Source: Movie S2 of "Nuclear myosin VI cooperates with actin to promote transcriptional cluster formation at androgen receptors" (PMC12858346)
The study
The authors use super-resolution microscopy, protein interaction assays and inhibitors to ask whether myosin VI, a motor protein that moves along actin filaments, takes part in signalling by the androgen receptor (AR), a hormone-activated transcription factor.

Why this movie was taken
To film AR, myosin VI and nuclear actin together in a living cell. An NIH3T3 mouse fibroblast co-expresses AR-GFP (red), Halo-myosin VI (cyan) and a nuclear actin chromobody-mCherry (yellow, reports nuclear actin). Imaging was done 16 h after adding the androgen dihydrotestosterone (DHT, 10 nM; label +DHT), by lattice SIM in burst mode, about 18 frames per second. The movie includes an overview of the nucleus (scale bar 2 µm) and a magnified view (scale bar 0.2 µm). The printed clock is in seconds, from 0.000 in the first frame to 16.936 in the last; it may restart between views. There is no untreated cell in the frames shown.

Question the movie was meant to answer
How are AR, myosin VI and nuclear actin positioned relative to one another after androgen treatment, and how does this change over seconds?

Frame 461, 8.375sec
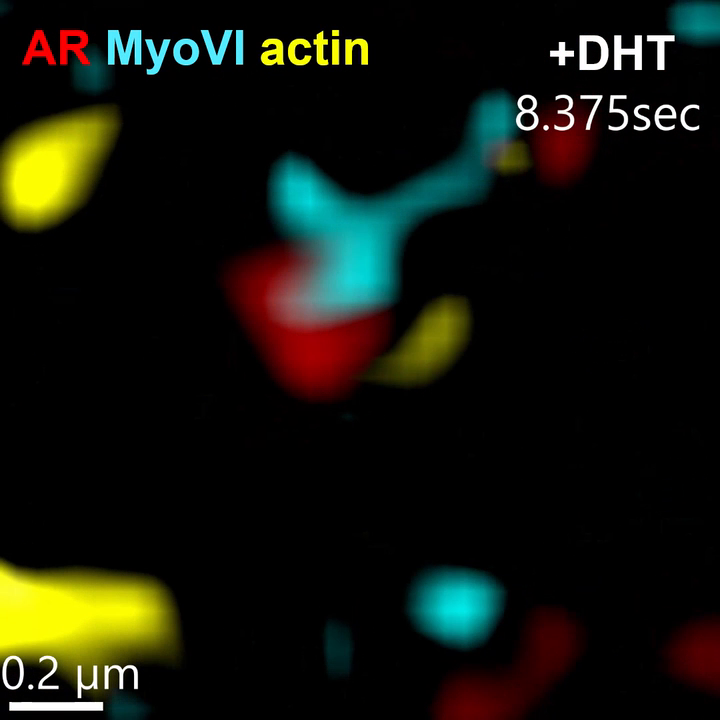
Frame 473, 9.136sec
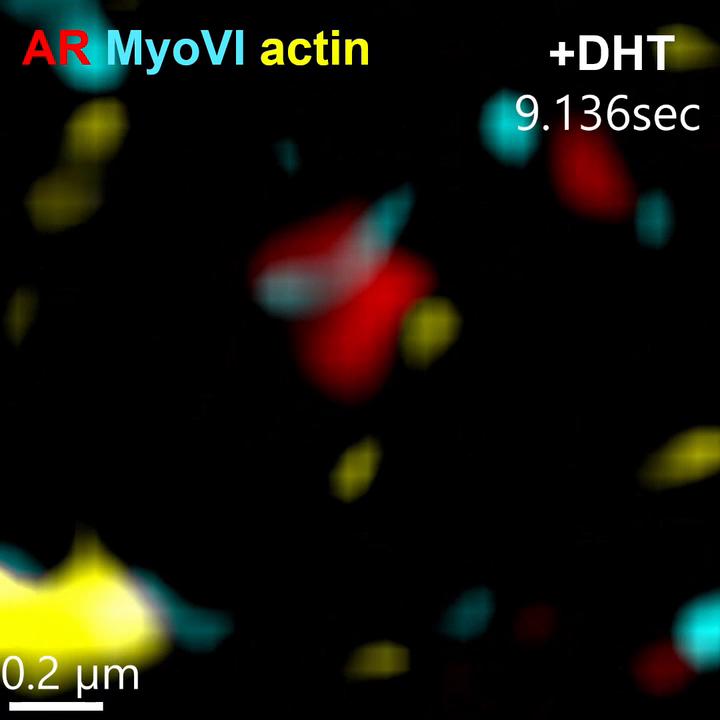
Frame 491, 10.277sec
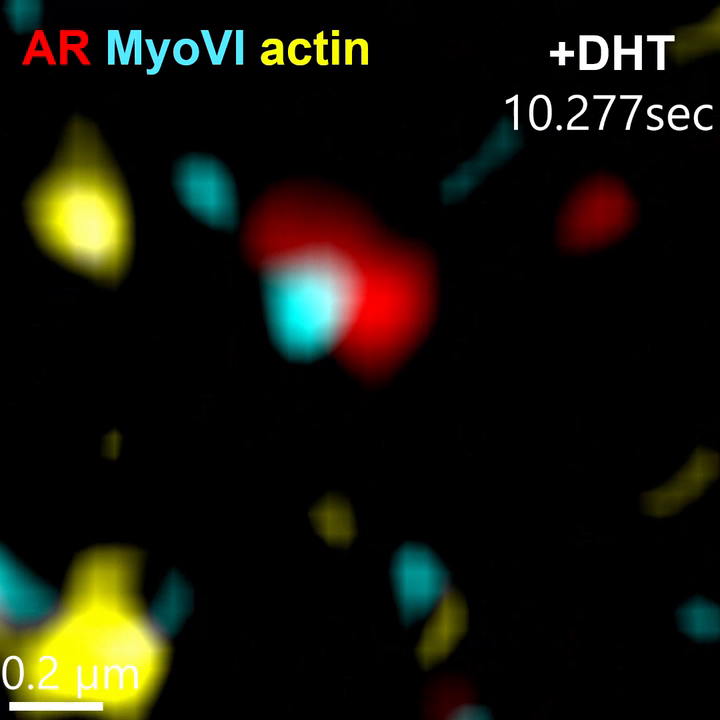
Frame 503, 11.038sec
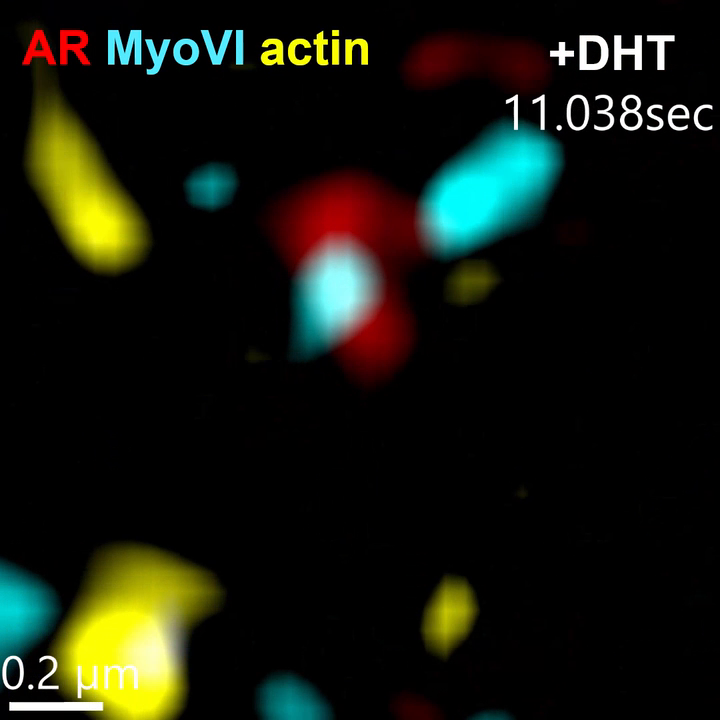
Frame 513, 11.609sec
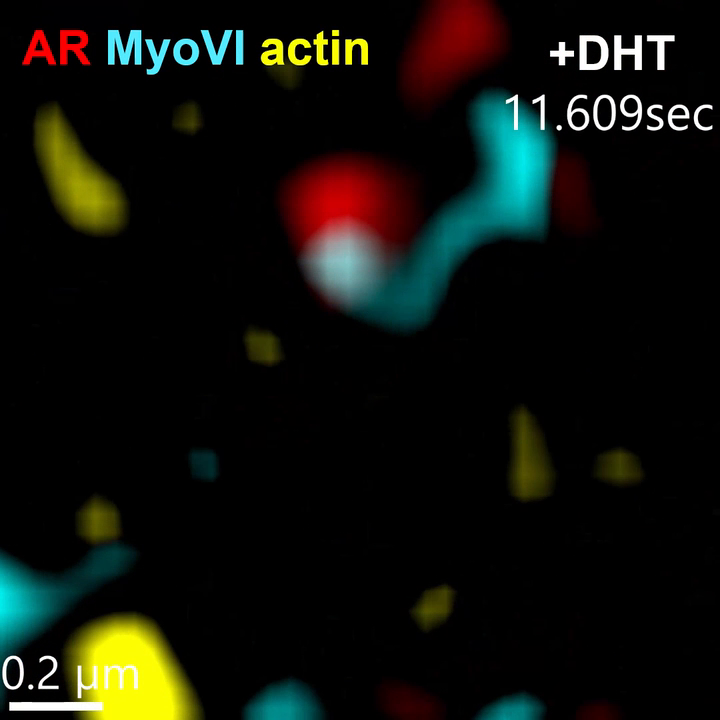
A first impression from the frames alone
Myosin VI twice forms a strand of about 0.6–0.8 µm between the same two AR sites. Seen: a continuous motor strand reaches from an actin dot beside the upper-right AR to the central AR at about 8.0–8.9 s and breaks in its middle. Motor then rebuilds partly along the same path and spans again at about 11.2–11.8 s. Each strand appears faster than processive walking allows, and no actin lies along its length. Inference: many motors may decorate a pre-existing track, such as a chromatin fibre linking two AR sites or a filament too thin for the chromobody. A linear motor assembly between receptor sites is not anticipated by the background. The first strand coincided with a nucleus-wide pattern jump, which lowers confidence.

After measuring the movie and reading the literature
Fleeting myosin VI strands between androgen receptor spots
In one nucleus, myosin VI twice appears as a thin strand from one androgen receptor spot towards a different second spot each time, but the strands are shorter-lived than the stretch of raw exposures that the processed images appear to share, and the paper already describes and pictures such bridges.

Myosin VI is a motor found at androgen receptor (AR) clusters in the nucleus. The first reader saw it form a strand twice between the same two AR sites and proposed motors coating a hidden track. What causes the strands cannot be tested from this film: there are no raw frames, no DNA label and no untreated cell.

The strands are there: two, in one nucleus, at about 8.2-8.9 s and 11.2-11.8 s, and again in the overview replay. Myosin stays above zero along each, with no actin signal on the path.

Three parts of the description fail. The far partner differs: the AR spot reached by strand 1 fell from 113 to 15 before strand 2, which ended near another spot then brightening. The length is uncertain, because the two scale bars disagree about 1.7-fold, giving roughly 0.7 or 0.4 um. The speed is uninformative: myosin and actin correlations share a knee near 1.9 s, as if neighbouring pictures share raw exposures that long. Nucleus-wide myosin jumps come about every 1.90 s; one of the two strands is born on a jump and the other ends on one. All 60 elongated myosin objects lasted less than one window. A published test of this burst mode found no gain in time resolution.

I favour, at about 55%, mobile or flickering myosin beside AR, shaped into strands by the processing. The smearing is inferred, and several results count against it: the strands come from largely separate raw data; objects last a median 1.5 pictures, shorter than plain averaging predicts; births are only mildly enriched at jumps, 7 of 56; and the jump periodicity test was mixed.

A real brief bridge is the main rival, about 30%. In Movie S1, another cell, one of two strands viewed joins two AR spots. Elongated myosin objects end on two AR spots in 14 of 60 cases against 4.5 expected. But they end on two actin spots as often, 13 of 60 against 3.5, and actin strands end on two myosin spots in 7 of 7 against 2.4, so the excess is not AR-specific and may be colour mixing.

Bridging is not new. The paper says myosin VI 'appeared to bridge' AR clusters, marks one in Fig. 3A and prints strand 1 in Fig. 3D without comment. What is left is recurrence beside one AR spot, in one nucleus.

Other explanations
(1) Real, short-lived myosin VI bridge between AR clusters, the authors' reading; about 30%. For: 3 two-AR strands in 2 cells. In this nucleus elongated myosin objects end on two AR spots in 14 of 60 cases against 4.5 expected when swung about one end (p 5e-5), and 52 of 265 against 21.2 for objects of at least 0.25 um; the rate with AR shifted in time is 0.03-0.12 against 0.23. Against: myosin objects end on two actin spots as often, 13 of 60 against 3.5, and actin strands end on two myosin spots in 7 of 7 against 2.4 and on two AR spots in 3 of 7 against 0.8. So the excess is not AR-specific; colour mixing in the compressed video or a shared reconstruction window could cause it.
(2) Many motors on an existing chromatin fibre or unlabelled filament, the first reader's inference; about 7%. For: no actin on the path, recurrence at one AR site. Against: far AR spot differs, strand 2 bows below strand 1's path, speed argument void. No DNA label: untested.
(3) Processive walking; under 3%. Not testable at this time resolution.
(4) Reconstruction noise with no myosin there; about 5%. Against: myosin is seen near the central AR before, between and after the strands.

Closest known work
Nearest: PMC12858346 (source, opened): the same bridging of AR clusters by myosin VI, with strand 1 printed. Left as new: only the recurrence beside one AR spot within about 3 s, in 1 nucleus. PMC7901338 (opened, passages): rolling SIM / Elyra 7 BURST adds no temporal resolution; differs in not studying moving spots drawn as strands in nuclei. PMC8924246 (opened, passages): nuclear myosin VI anchors RNA polymerase II clusters and needs actin, by STORM; clusters rather than strands, not AR. It cites a preprint, 'Myosin VI moves on nuclear actin filaments and supports long-range chromatin rearrangements' (title only; not found in the search). PMC5707354 (abstract only): myosin VI binds DNA with NDP52 and interacts with nuclear receptors.

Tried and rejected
First nucleus-wide search was dominated by the saturated actin aggregate near (443,441), where yellow plus cyan clips and fakes AR; repeated without that area and saturated pixels. With them removed, frame-level counts in a check were 25 against 8.2-11.0 expected. The jump-frame count in a check was void (no transition passed the threshold); fixed in a check. Template matching in checks used too large a scale and found the wrong place; fixed in a check after viewing. Low-threshold zoom extents include the printed clock. The periodicity test does not by itself establish 1.9 s, which rests on the listed jump times. The toy is an average, not a SIM reconstruction.

